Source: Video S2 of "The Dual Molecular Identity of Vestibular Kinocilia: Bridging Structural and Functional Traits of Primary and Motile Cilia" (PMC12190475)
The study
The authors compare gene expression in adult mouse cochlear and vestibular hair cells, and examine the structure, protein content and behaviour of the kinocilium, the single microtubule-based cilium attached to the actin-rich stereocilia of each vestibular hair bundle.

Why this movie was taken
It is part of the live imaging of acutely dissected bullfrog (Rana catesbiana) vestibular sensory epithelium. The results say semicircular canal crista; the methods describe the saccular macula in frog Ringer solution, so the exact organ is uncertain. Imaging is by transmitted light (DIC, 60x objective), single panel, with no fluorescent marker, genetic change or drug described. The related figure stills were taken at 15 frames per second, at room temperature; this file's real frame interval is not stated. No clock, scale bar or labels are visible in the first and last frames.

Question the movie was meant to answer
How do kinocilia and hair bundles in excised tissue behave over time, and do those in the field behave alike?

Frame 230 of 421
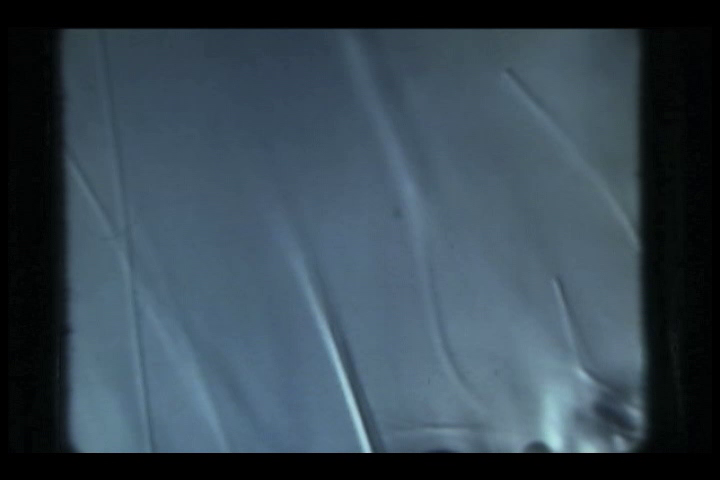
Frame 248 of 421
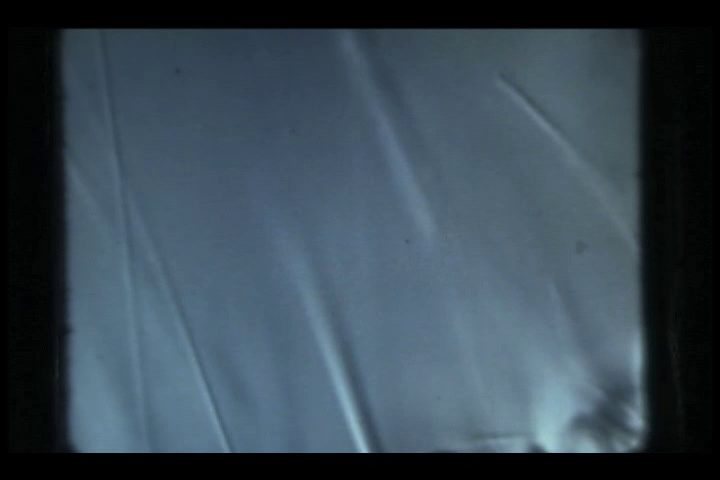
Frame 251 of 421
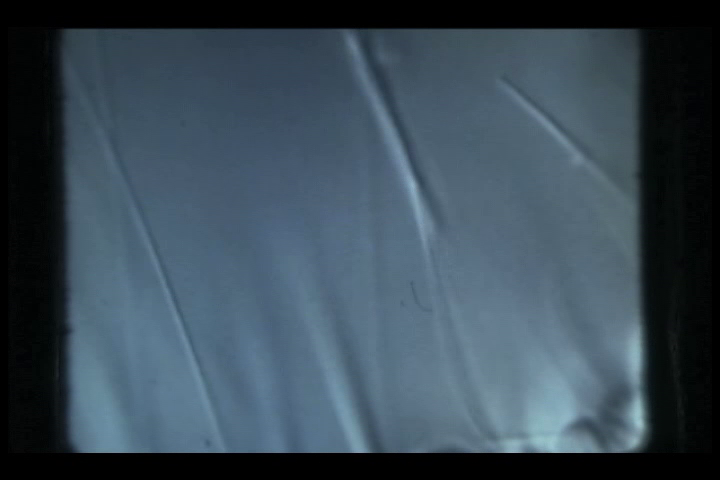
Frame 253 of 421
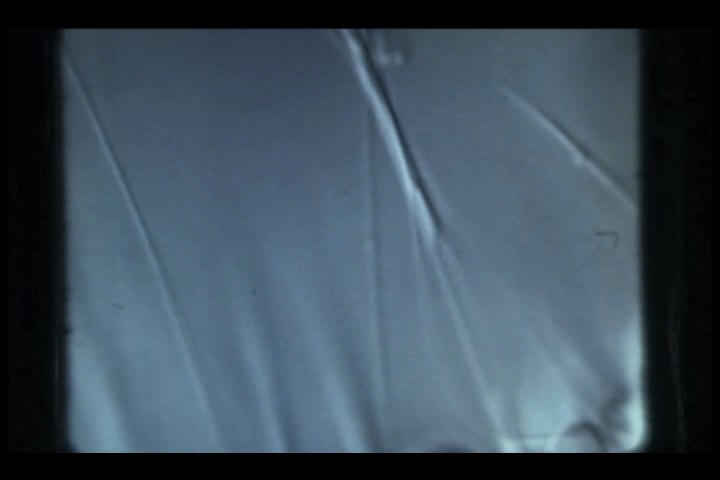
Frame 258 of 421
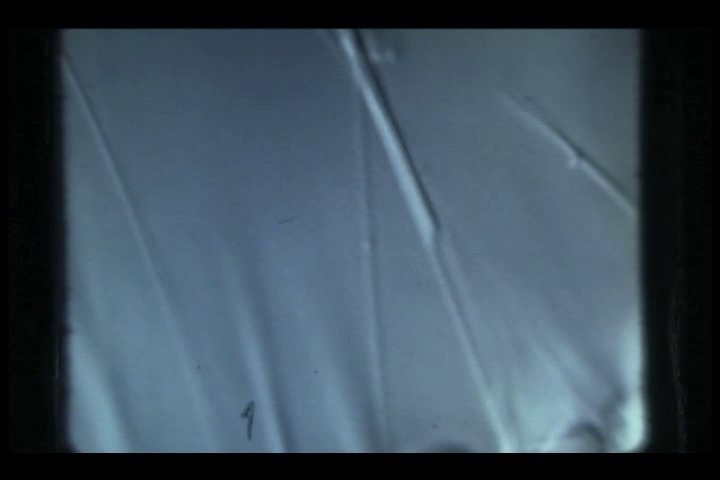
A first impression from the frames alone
Neighbouring processes differ sharply in motility. Seen: the short process stays still at 230-245 while the cilium cycles. The straight shaft holds its line at 253-270, and is visible together with the displaced cilium at 337-338 and 347-349. Inference: motility may depend on cell type, maturity, axonemal composition, damage or restraint. The straight shaft could simply be held by the thick segment, but the short process ends freely in the field and still does not beat.

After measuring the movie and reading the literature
One cilium beats; its short neighbour stays still
In one field of excised frog balance-organ tissue, one long cilium beats while one short process beside it shows no beat that we could measure, but another long shaft sways at the same rate, and the authors already say that only about 1-5% of these cells beat.

What cannot be tested comes first: nothing in this movie shows why a process is still. There is no label, no cell identity, no manipulation, and one field, so the proposed causes (cell type, maturity, axoneme, damage, restraint) stay open.

Hair cells of the balance organs carry one true cilium, the kinocilium, beside a stiff bundle of stereocilia. Here 1 cilium beats with a whip-like sweep, every 13.4 frames early and 10.7 frames late. The 1 short process at lower right shows no measurable beat: 0.16 px or less, below the null in 6 of 6 tests, while an added 0.3 px motion was recovered. In the frames the first reader named, 230-245, the evidence is weaker. The process shifts 1.7-3.3 px, mostly with a distant stripe, and a residual of 0.2-0.5 px over about one beat remains. A large beat is excluded, a very small one is not.

The straight shaft is sharp for 18 frames, under two beats, and runs end to end with the thick segment. Fig. 7B shows a cilium bowing from such a bundle, so I infer that it is the tethered bundle and not a still kinocilium of another cell.

The first reader missed a neighbour that moves. The upper-right shaft sways 6-9 px and changes period as the cilium does. Locking exceeds its null only slightly (0.94-0.96 against 0.88-0.95), and cycle lengths agree in 1 of 2 segments. In S1, probably the same field, a shaft does likewise (0.88 against 0.81). The sway is larger at the tip, which suits a passive shaft, but a second active cilium or shared focus change is not excluded.

The short process stands on a distorted clump, beside swollen cells in S1. Damage is the simplest guess, and the process may not be a kinocilium. That it ends freely and does not beat therefore says little about intrinsic motility.

The main point is already published. The authors report motility in about 1-5% of crista hair cells, suggest variable preservation, and in mouse could not assign cell type; the eLife version repeats the percentage and the Insight asks why motility is so rare in vitro. Few motile among many immotile cilia is also known from the zebrafish ear. Only the swaying shaft was not found in print, from one field. A test would be to film it while the beating cilium is held or cut.

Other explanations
1. The short process is a stereocilia stub or debris, not a kinocilium (about 45%, overlaps the best explanation). For: short, rigid, on a damaged cell. Against: slender free shaft; DIC cannot decide.
2. Intrinsic difference by cell type, maturity or axoneme (about 10%). For: the paper finds motile-cilia genes in both vestibular types and could not say which moves. Against: no cell type is identifiable and n = 1 still process.
3. The short process beats weakly, along the optical axis or at other times (about 15%). For: in the reader's window a residual of 0.2-0.5 px remains, and much of the long windows is out of focus. Against: 6 of 6 long-window tests below null.
4. The upper-right shaft is a second active kinocilium at the same rate, coupled or not (about 25%; passive about 65%; shared focus or support motion about 10%). For active: 6-9 px sway, and cycle lengths not matched in 1 of 2 segments. Against: no whip-like stroke seen; same period change. The movie never shows either one alone.
5. Artefact behind the main contrast (under 5%). Against: stable gate, recovered injections.

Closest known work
Nearest: PMC12190475 (opened), the source: same movie, and the same statement that only a minority (~1-5%) of cells beat, with preservation as the suggested reason. Left as new: only the swaying upper-right shaft and the measured bound on the short process, from one field.
PMC13108966 (opened by passages): eLife version, same 1-5%, frequency 5-10 Hz.
PMC13143272 (opened): Insight; asks why motility is so rarely seen in vitro; no new data.
PMC3555896 (opened): zebrafish otic vesicle, 92-98% of cilia including kinocilia immotile, a few motile cilia; same kind of mixture, in an embryo.
PMC5608511 (search abstract only): left-right organizer cilia with dynein arms that stay immotile.
PMC4634766 (search abstract only): hair bundles synchronise when joined by beads; not kinocilia beating.

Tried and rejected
Straight-template tracking fitted the curved cilium poorly. Flow tracking in 182-198 and 222-246 lets drift leak into the beat band; its values (0.5-1.6 px for the short process) are reported but not relied on. Drift-corrected tracking of those windows is too short for a null. The first automatic cycle-length correlations (-0.53 and 0.53) included an unmatched first cycle (interval 0); I dropped that cycle and retested, a choice made after seeing the result. The stripe and left shaft 2 lie near the null with amplitudes of 0.4 px or less, so I claim no motion for them. Beat intervals of 18-26 frames at 211-276 are read as missed detections in defocus, since the row 300 kymograph shows beats continuing. S1 was not registered to S2. My first draft gave the PLV of the upper-right shaft more weight than its null allows, and I have lowered that claim.

